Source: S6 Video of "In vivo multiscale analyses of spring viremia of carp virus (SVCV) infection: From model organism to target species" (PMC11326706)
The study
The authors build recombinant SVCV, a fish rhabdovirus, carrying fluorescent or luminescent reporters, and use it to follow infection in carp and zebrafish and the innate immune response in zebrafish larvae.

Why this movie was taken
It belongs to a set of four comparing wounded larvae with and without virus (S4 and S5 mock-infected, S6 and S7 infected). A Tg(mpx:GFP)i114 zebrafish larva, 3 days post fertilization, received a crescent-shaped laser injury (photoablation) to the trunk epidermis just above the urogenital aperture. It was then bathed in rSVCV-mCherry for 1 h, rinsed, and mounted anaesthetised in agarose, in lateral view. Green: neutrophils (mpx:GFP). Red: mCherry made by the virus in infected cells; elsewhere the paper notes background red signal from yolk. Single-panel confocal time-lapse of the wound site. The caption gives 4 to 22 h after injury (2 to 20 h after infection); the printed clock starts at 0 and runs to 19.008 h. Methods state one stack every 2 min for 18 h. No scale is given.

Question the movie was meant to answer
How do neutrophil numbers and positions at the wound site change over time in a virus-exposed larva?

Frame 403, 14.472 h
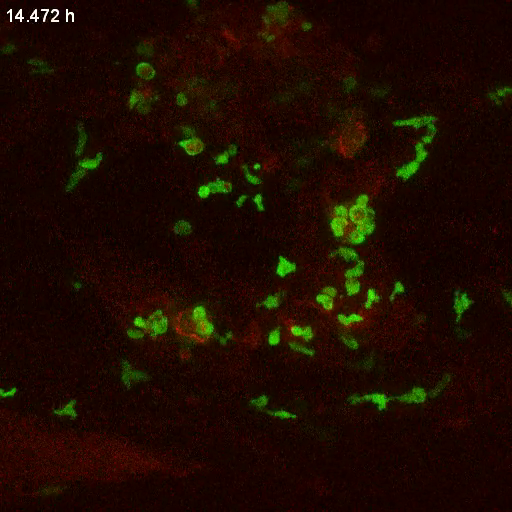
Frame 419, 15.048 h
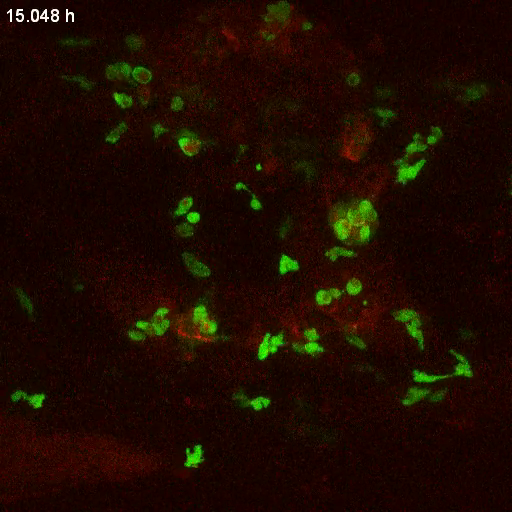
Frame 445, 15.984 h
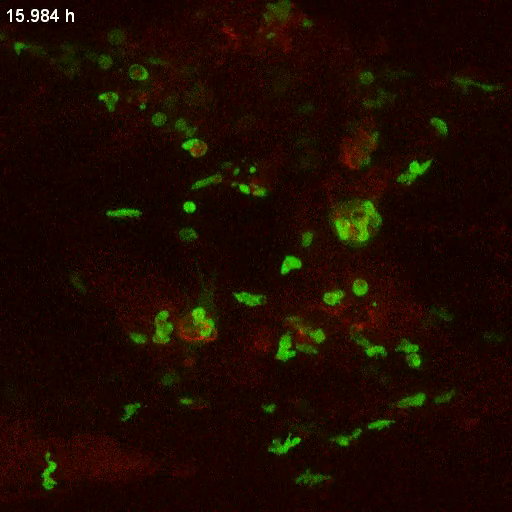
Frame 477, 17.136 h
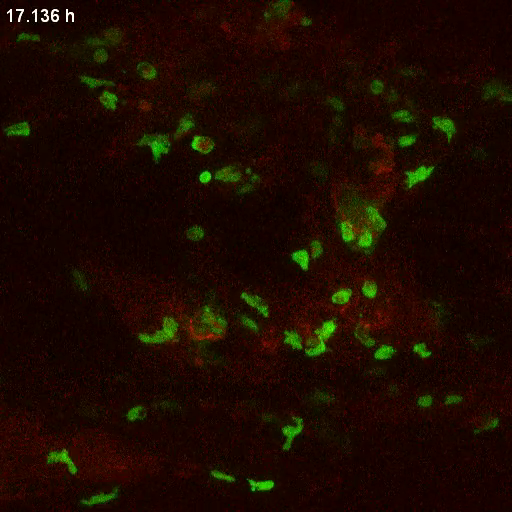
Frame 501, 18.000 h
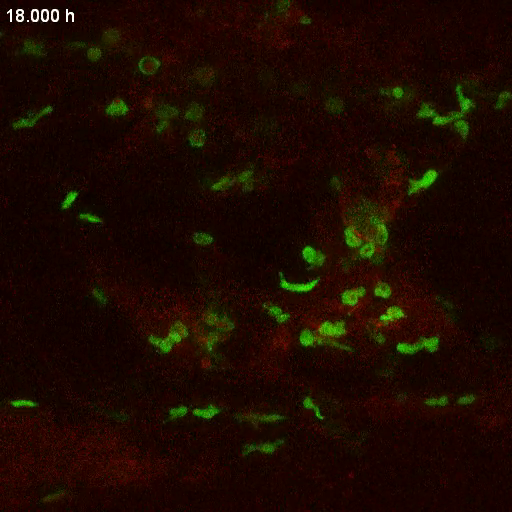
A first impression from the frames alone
A bright, smooth neutrophil sphere is displaced dorsally without visible protrusions, as if carried by an unlabelled cell. The carrier's round partner becomes a compact bright ball by about 14.5-15 h. From about 15.7 to 17.1 h it shifts dorsally by more than its own diameter and stays spherical. The ring-shaped neutrophil on the dorsal arm and a dim oval cell just ventral to the ball shift much less. A rounded, possibly dying neutrophil should not crawl without protrusions. Transport inside an unlabelled macrophage is a plausible guess. It ends beside the remnant of the broken-up forked cell, where a phagocyte might gather several corpses.

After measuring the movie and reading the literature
A round neutrophil travels without visible crawling
One smooth, round neutrophil at a fish skin wound wanders several times its own width in steady runs that the surrounding tissue does not share and shows no visible crawling; what moves it, and whether it is dead, cannot be seen in this movie.

No test here can show what moves this cell: macrophages and cell death are unlabelled and raw stacks are not available. The one test of cause that could be run, whether the ball steps further while touching labelled neutrophils, came out negative (2.24 px in contact, 2.63 and 1.98 at gaps of 4-8 and 8-15 px).

After a wound, spent neutrophils often round up and are removed by macrophages. The first reader saw one smooth green ball shift dorsally without protrusions. That is right, for one ball of one followed in this movie. From frame 438 to 476 it moves 41 px, about 3.7 diameters. Relative to a dim oval neighbour it moves about 36 px, and the whole field shifts about 1 px dorsoventrally. Outline and brightness stay nearly constant to frame 484. Successive steps point the same way more than chance allows, so it is not diffusing.

The story starts earlier. A round partner beside a ring-shaped neutrophil is flattened against it and emerges as a ball at 372-373. It then moves about 74 px ventrally, touching crawling neutrophils on part of the way; another touches it at 428-432. The dorsal shift is the return leg. It ends by closing a 20 px gap to a dim lumpy cell that hardly moves, after which both drift together. The ball is lost at 500-512 while its neighbours mostly stay visible, so the ball seen at 516-530 may be another.

An unseen cell, most simply a macrophage, is a fair inference for the runs without labelled contact (433-446). No trace of it was found, though that measure had no positive control. Steady brightness argues against digestion in an acid compartment (inference). Self-movement of a live round cell remains possible: its total GFP is that of a whole neutrophil.

Elsewhere, persistent travel was found in 0 of 3 balls tested. Two in mock larvae moved beyond the field shift, one with uncertain identity, and a third rode with the tissue. In the second infected larva none of nine long tracks ranged more than 15 px. Virus is not shown to matter.

The source paper plots only mean green at the wound. Contact transfer of spores between zebrafish leukocytes, rounded apoptotic neutrophils, their clearance and corpse-laden moving fly macrophages are known. What is left is one looping route.

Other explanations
1) Labelled neutrophils only push or drag it (0.25): for - contacts at 398-419 and 428-432, and smallest steps when labelled cells are over 15 px away (1.14 px, n=10); against - persistent motion at 433-446 without contact, no larger steps in contact. 2) Live rounded neutrophil moving itself by unresolved blebs or an out-of-plane protrusion (0.2): for - total GFP of a whole cell (20.6-21.6 thousand; other objects' median 19-20 thousand), stable brightness, elongation at 396-401, it came off the ring cell after being flattened; against - no visible shape change in later runs. 3) Local fluid flow (0.05): correlated steps exclude diffusion, not flow. 4) Tissue drift (under 0.02): checks. 5) Tracking swap before frame 486 (0.03); after 490 a different ball is a real possibility (0.2). 6) An unseen arm of the lumpy cell pulls it on the last leg only (compatible with the main view, 0.3); that cell may be a GFP-loaded macrophage or a defocused neutrophil.

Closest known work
Nearest opened: PMC6746390 (passages): zebrafish neutrophils hand fungal spores to macrophages through tethers. Same: contact transfer between leukocytes; differs: spore cargo, both cells labelled. PMC7612538 (passages): fly macrophages bearing many corpses keep normal motility and acidify corpses. Same: moving corpse carriers; differs: fly, labelled carriers, no neutrophils. PMC5105078 (passages): small rounded zebrafish neutrophils linked to apoptosis; no transport in the passages read. PMC6124908 (passages): clearance of apoptotic neutrophils by macrophages at zebrafish wounds; no single-corpse track in the passages read. Abstract only: PMC1716176 (neutrophils eating dying neutrophils, mouse lung), PMC7262594 (fly corpse uptake). Left as new: only the looping route of one rounded neutrophil with its contacts; no mechanism.

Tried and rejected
Tissue drift. Free diffusion. Halo or lead/trail trace of a carrier: none, but no positive control. Larger steps during labelled contact: not found; the contact measure cannot resolve gaps under about 2.3 px. Persistence in other movies' balls: not found, 0 of 3. Virus dependence: not supported. Whole-field focus change as cause of the 500-512 gap: not supported, neighbours mostly kept their signal. Scale: rough comparison with the bar in Fig 12C, too uncertain to use.

